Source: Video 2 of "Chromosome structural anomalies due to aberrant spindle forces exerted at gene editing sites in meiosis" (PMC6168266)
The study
The authors overexpress Plk4, a regulator of microtubule-organizing centers, in mouse oocytes during their growth in the ovary (ZP3-Cre removes a floxed stop cassette in front of mCherry-Plk4). They test what this does to the acentriolar microtubule-organizing centers, the spindle and the chromosomes in the first meiotic division.

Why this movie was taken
It follows the chromosomes live in one Plk4-overexpressing oocyte (apparently transgenic line A) during meiosis I. Chromosomes are labelled with histone-RFP and shown in inverted gray levels (dark on a light background); the spindle is not shown. A normal mouse oocyte has 20 bivalents at this stage. Single panel, spinning-disk imaging. Printed times are relative to nuclear envelope breakdown (NEBD), from NEBD + 3h50 to NEBD + 8h50; 16 frames, so about 20 min apart if evenly spaced. No scale bar is visible in the frames supplied. An asterisk in the last frame is an added annotation; its legend is not available.

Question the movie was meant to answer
How do the chromosomes look, and how does each one move and position itself over time, during meiosis I in an oocyte with excess Plk4?

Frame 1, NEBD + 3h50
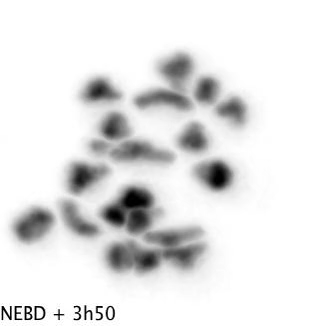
This is a mouse oocyte in prometaphase of meiosis I, with its condensed bivalents still separate and not gathered into a plate. Each bivalent is a pair of homologous chromosomes held by chiasmata and arm cohesion. The oocyte has no centrioles, so microtubules nucleated near chromatin and at acentriolar organizing centers (MTOCs) must be sorted into two poles. In other mouse oocytes, bivalents gather in a belt around a round spindle, which then elongates and stretches their homologs toward opposite poles (PMC12457643). Plk4 contributes to microtubule nucleation at MTOCs (PMC5674873). In a companion movie of this study, the spindle of a Plk4-overexpressing oocyte is already elongated 2h30 after NEBD, when the control's is still a ball. Forcing early bipolarity by another route left chromosomes poorly aligned (PMC5797964).

Histone-RFP resolves about 20 bodies, compatible with the normal 20 bivalents, though overlap prevents an exact count. They are spread widely, many around a sparse central region, with one lying out at the edge and three packed together. If this spindle also elongated early, they may have been strewn along it before forming a belt, but the spindle is not shown, and a belt seen obliquely remains possible. Several bivalents are drawn into long bars while others are compact or triangular. The bars are probably stretched by opposing pulls on their homologs, and the compact ones may be under less tension or seen end-on.

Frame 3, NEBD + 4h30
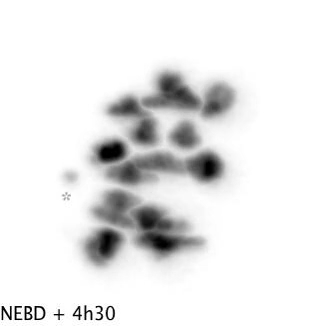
The bivalents are congressing toward a common midzone, consistent with microtubules being sorted along one main axis despite excess Plk4. Over 40 minutes the scattered set narrows into a loose, elongated band. The outlying bivalent steadily moves in to join it, and the packed trio breaks up as bivalents are repositioned. Many stretched bivalents now lie nearly parallel and across the band, as expected if their homologs are pulled toward opposite poles. Compact ones persist, so attachment is probably still uneven, though some may be seen end-on.

The asterisk marks a small, faint chromatin body left outside the band while whole bivalents gather. Similar small bodies lay on that side earlier, but I cannot trace one continuously. It may be a chromosome fragment pulled away from its bivalent, or a stretched end joined by a thread too thin to see; a bivalent out of focus is also possible. My earlier count of about 20 may therefore include bodies that are not whole bivalents.

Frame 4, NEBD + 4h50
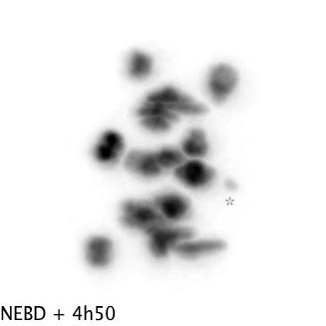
Congression advances unevenly, with bivalents still being repositioned rather than held in a stable plate. Those in the middle draw closer together, and several near one end stack as parallel bars, consistent with attachment along a shared axis. Yet a compact bivalent now lies clear of that end, another drifts further outward, and a third is left behind as its neighbours shift inward. Rotation of the spindle could explain part of this. The dense bivalent at the edge now shows two lobes and has turned oblique to most bars, so its attachments may still be changing. The lobes need not be its two homologs: in a centromere-labelled oocyte of the same study, some bivalents have lobes on either side of the line joining their two kinetochores.

The asterisk now marks a faint body on the opposite side of the band. If it is the same body, it crossed within 20 minutes, independently of any visible bivalent. That favours a mobile chromosome fragment over a tethered stretched end, and its signal, only a few percent of an isolated bivalent's, makes a whole bivalent unlikely. However, I cannot see the crossing, so two separate fragments, one now out of view, remain possible.

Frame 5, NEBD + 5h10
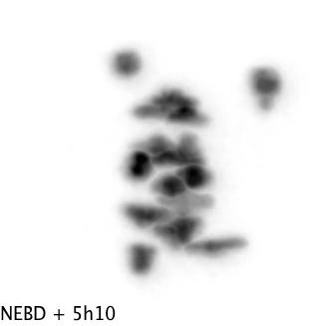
Alignment now splits: most bivalents are drawn into a narrower band while a few are carried away from it. The dense two-lobed bivalent and the compact one near the far end both move in from the same flank. At the opposite end, one compact bivalent travels more than its own length outward along the presumed spindle axis, and its neighbour drifts slightly the other way. Because these two diverge, rotation of the spindle alone cannot explain their movements. The outgoing bivalent is probably pulled mainly toward one pole, or toward an extra MTOC. Its short tail could be a stretched arm, pericentric chromatin under a pull back toward the band, or an overlapping fragment.

The two-lobed bivalent has come up against the flank of the band but not into its middle, with its lobes along the band, crosswise to the stretched bars. That arrangement does not reveal its attachment: bioriented bivalents can show lobes on either side of their kinetochore axis, as centromere-labelled chromosomes in the same study do, and lateral microtubule contacts can also bring a bivalent in before biorientation. The marked small body is no longer distinguishable, so its identity stays open.

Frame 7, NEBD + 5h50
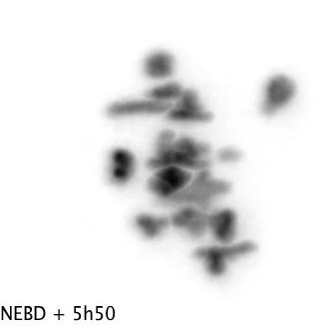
The spindle is still recruiting stragglers, but it is not holding every bivalent it gathers, so alignment remains in flux. The compact bivalent at the far end moves about two of its own widths toward the band, mostly in the first 20 minutes, and stops against a stretched bar. The neighbour of the outgoing bivalent moves in during the second 20 minutes, so its outward drift was only an excursion. The outgoing bivalent stays stranded.

The two-lobed bivalent slides steadily away from the flank of the band, roughly doubling its distance from the midline, with its lobes still crosswise to the bars. Unequal pulls or lateral transport on attachments still being corrected could explain this. Some bars lengthen while one near the far end probably becomes compact, consistent with uneven, changing tension.

A small body marked beyond the two-lobed bivalent at 5h30 is gone by 5h50, when a broader faint body, about twice as large, lies across the band. A mobile fragment is possible, but continuity is unproven.

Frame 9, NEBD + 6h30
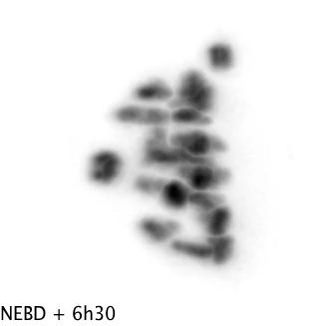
The spindle is still exchanging bivalents between its band and its flanks, and the band itself widens again. The outgoing bivalent barely moves until 6h10, its tail drawn out further, then vacates its position by 6h30. It most probably returned to the near end of the band, where a body has enlarged as if two bivalents overlap. The compact body now beyond that end matches the smaller neighbour in histone signal and fits the outgoing bivalent poorly. Loss from view is still possible. Rapid movement after a long stall would fit a changed attachment.

The two-lobed bivalent moves farther out by 6h10, then roughly holds its distance, coming back only slightly. Its lobes broaden toward a ring, probably because it rotates to show a ring-shaped bivalent, with no clear stretch toward both poles. At the far end, the bar and compact bivalent slide past each other to lie end to end, then hold. This staggered, two-deep band is not a settled metaphase plate.

A faint marked body appears far from the band at 6h10, but at most a trace remains by 6h30, so a fragment remains unproven.

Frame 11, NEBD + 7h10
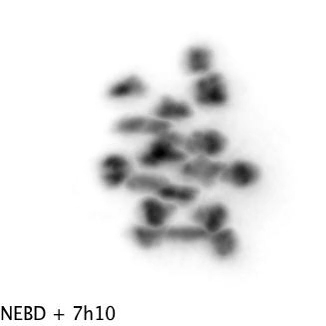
The spindle is losing alignment instead of settling into metaphase: bivalents spread toward both flanks, while intact stretched bars show that homologs have not separated. At mid-band, a dense compact bivalent slides out by 6h50 and farther by 7h10, opposite the two-lobed one, which moves slightly inward, then holds with its lobes crosswise. This loss is probably a bivalent drawn toward one pole, or an extra MTOC, on unbalanced attachments. At the far end, a bar now lies between two compact bivalents, one toward each presumed pole.

The near end changes fastest. At 6h50 three large bodies lie where there were two, one far over on the opposite flank; by 7h10 that one has vacated its place and two remain, one enlarged. This supports my overlap reading at 6h30. The size and signal of the far body fit the bivalent that was stranded on the first flank until 6h10. If it is the same one, it passed from one flank to the other in about 40 minutes and then came back, as expected if its kinetochores let go of one pole and were caught by the other, though movement through focus is possible.

A small marked body beyond the mid-band outlier at 6h50 is unseen at 7h10, when that bivalent may hide it. A mobile fragment remains plausible but unproven.

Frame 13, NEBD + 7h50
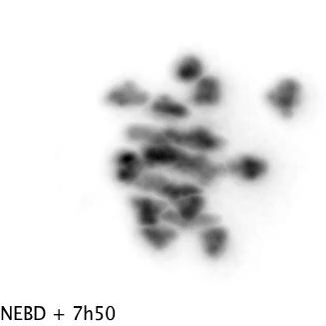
The spindle keeps its middle bivalents under tension without narrowing the band much, and again fails to hold every one. At mid-band, a dense triangular bivalent draws out into a bar and its neighbour lengthens too, probably as their homologs come under opposing pulls. The two-lobed bivalent moves in, mostly after 7h30, its lobes still crosswise, an outline that leaves its biorientation undecided. At the far end, two compact bivalents shift inward and one now overlaps the stretched bar.

Near the other end, a bivalent emerges by 7h30 and lies stranded farther out by 7h50. The enlarged body beside it shrinks to ordinary size, which supports two overlapping bivalents at 7h10. The stranded one lies on the flank occupied until 6h10 and has a similar size and signal, so it is probably the same bivalent, back on that side after a spell on the other. The compact mid-band outlier moves inward, then back outward with a tail toward the band. In a centromere-labelled oocyte of the same study, such a tail ends at a kinetochore, so one homolog may be pulled back while the bivalent moves out. The shared flank suggests a shared pole or an extra MTOC, though I cannot see either. Homologs have not separated collectively.

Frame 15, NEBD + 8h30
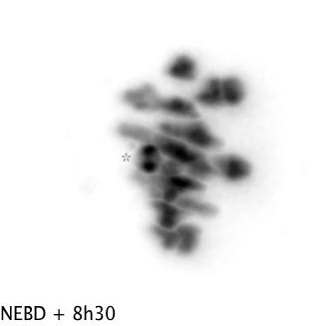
The spindle first tightens its band and then recovers its stragglers, bringing the bivalents closest to alignment, though not yet into a true metaphase plate. By 8h10 the middle half of the chromatin lies in about three quarters of its earlier width along the presumed spindle axis. The two-lobed bivalent enters the flank of the band in that step and holds there. Its lobes are rounder but still crosswise to the bars, which is compatible with biorientation and does not prove it. The stranded bivalent barely moves until 8h10, then travels almost two of its own widths inward to lie against a neighbour. The mid-band outlier also moves in after 8h10, and the two compact bivalents at the far end close together. These late returns suggest attachments are still being corrected, and weaken my idea that an extra MTOC was holding both outliers.

The marked body at 8h10 is small, round and clear of any bivalent, with only a few percent of a bivalent's signal, the best evidence yet for a detached chromosome fragment. By 8h30 only a trace is marked on the opposite flank, so crossing remains unproven. Stretched bars persist, showing no collective homolog separation.

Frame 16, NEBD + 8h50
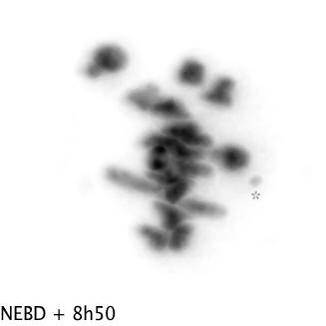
The spindle's recovery was short-lived: it keeps the middle of its band tight yet loses a bivalent from the near end. Of the three dense bodies there, one has left and a large round body with a small side lobe now lies far out on the opposite flank, while three are still accounted for. A bivalent has probably crossed between flanks within 20 minutes, likely after an attachment was released and recaptured toward the other pole. Its large size fits the one stranded until 8h10 better than its neighbours. If so, one bivalent has now been carried to each flank twice since 5h10, though overlaps break its track.

The two-lobed bivalent sinks deeper into the band, lobes still crosswise. Another bivalent now projects from that flank as a long bar, probably under tension, while the mid-band outlier stays outside with its tail. At the far end, two bivalents splay slightly apart.

The marked body is small, round and isolated beyond the outlier, strengthening the case for a detached fragment, though its route remains unseen. The movie ends without collective homolog separation, which alone does not prove delay, since normal anaphase can begin later.

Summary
In this oocyte, an acentriolar spindle must attach the homologs of each bivalent to opposite poles and balance their pulls to align them. At 3h50 about 20 histone-RFP bodies, probably mostly bivalents, lie widely scattered. By 4h30 to 4h50 most congress into a loose, elongated band, many stretched parallel across it, so the microtubules probably share one main axis despite excess Plk4. Single bivalents keep leaving and returning. From 5h10 one travels outward, and by 5h50 the two-lobed bivalent slides away from the flank. The band, narrow at 5h30 to 5h50, widens again by 7h10, tightens by 8h10, and most stragglers return by 8h30. At 8h50 a large body lies far out on the opposite flank. Unstable or unbalanced kinetochore attachments probably drive these excursions. Neither a settled metaphase plate nor collective homolog separation appears. A small marked body, probably a chromosome fragment, recurs from 4h30 to 8h50 on alternating sides of the band.

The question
The movie answers this partly. It shows clearly that condensed bivalents congress and often stretch, but that alignment stays incomplete and reversible for five hours. Compare 3h50 (scattered), 5h50 (narrow band with outliers), 7h10 (spread again), 8h30 (closest to aligned) and 8h50 (outliers again). The two-lobed bivalent is the best-followed individual. Several others become ambiguous through overlap, focus or 20-minute gaps, so the movie does not support a track for every chromosome. It cannot show that excess Plk4 causes this behaviour, because there is no control oocyte, spindle label or kinetochore label. A companion movie shows that a Plk4-overexpressing spindle elongates while the control's is still a ball, and early bipolarity produced in another way also left chromosomes misaligned (PMC5797964), so premature elongation is a plausible cause. The movie ends too early to establish delayed anaphase or missegregation.

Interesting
A small histone-RFP body is marked in eight frames, never two in one frame, on one side of the band or the other. It carries only a few percent of a bivalent's signal. It could be a fragment torn from a stretched or damaged chromosome; similar small bodies are arrowed in two centromere-labelled image stacks of the study. I am fairly confident that it is chromatin smaller than a bivalent, less so that it is one continuous object shuttling across the spindle. Faster full-volume imaging, with centromere, telomere and γH2AX labelling, would test this.

One large bivalent near one end seems to shuttle between flanks: out on one side at 5h10 to 6h10, on the other at 6h50, back on the first at 7h30 to 8h10, and on the other again at 8h50. Size and signal fit one object, but overlaps interrupt the track. Repeated release and recapture of its kinetochores by opposite poles would explain it; live kinetochore imaging, then fixation after cold treatment, could show its attachments.

The two-lobed bivalent reaches the flank at 5h10, leaves, and re-enters by 8h10, its lobes mostly crosswise to the bars. This shape does not show a lack of biorientation, since centromere-labelled bivalents of the study can have lobes on either side of the kinetochore axis. Long, probably tense bivalents coexist with compact ones even at 8h50. Plk4 excess may make pulling forces uneven, but chiasma position, orientation and chromosome size also contribute. Inter-kinetochore distances in three dimensions, compared with controls and after low-dose nocodazole, would test it.

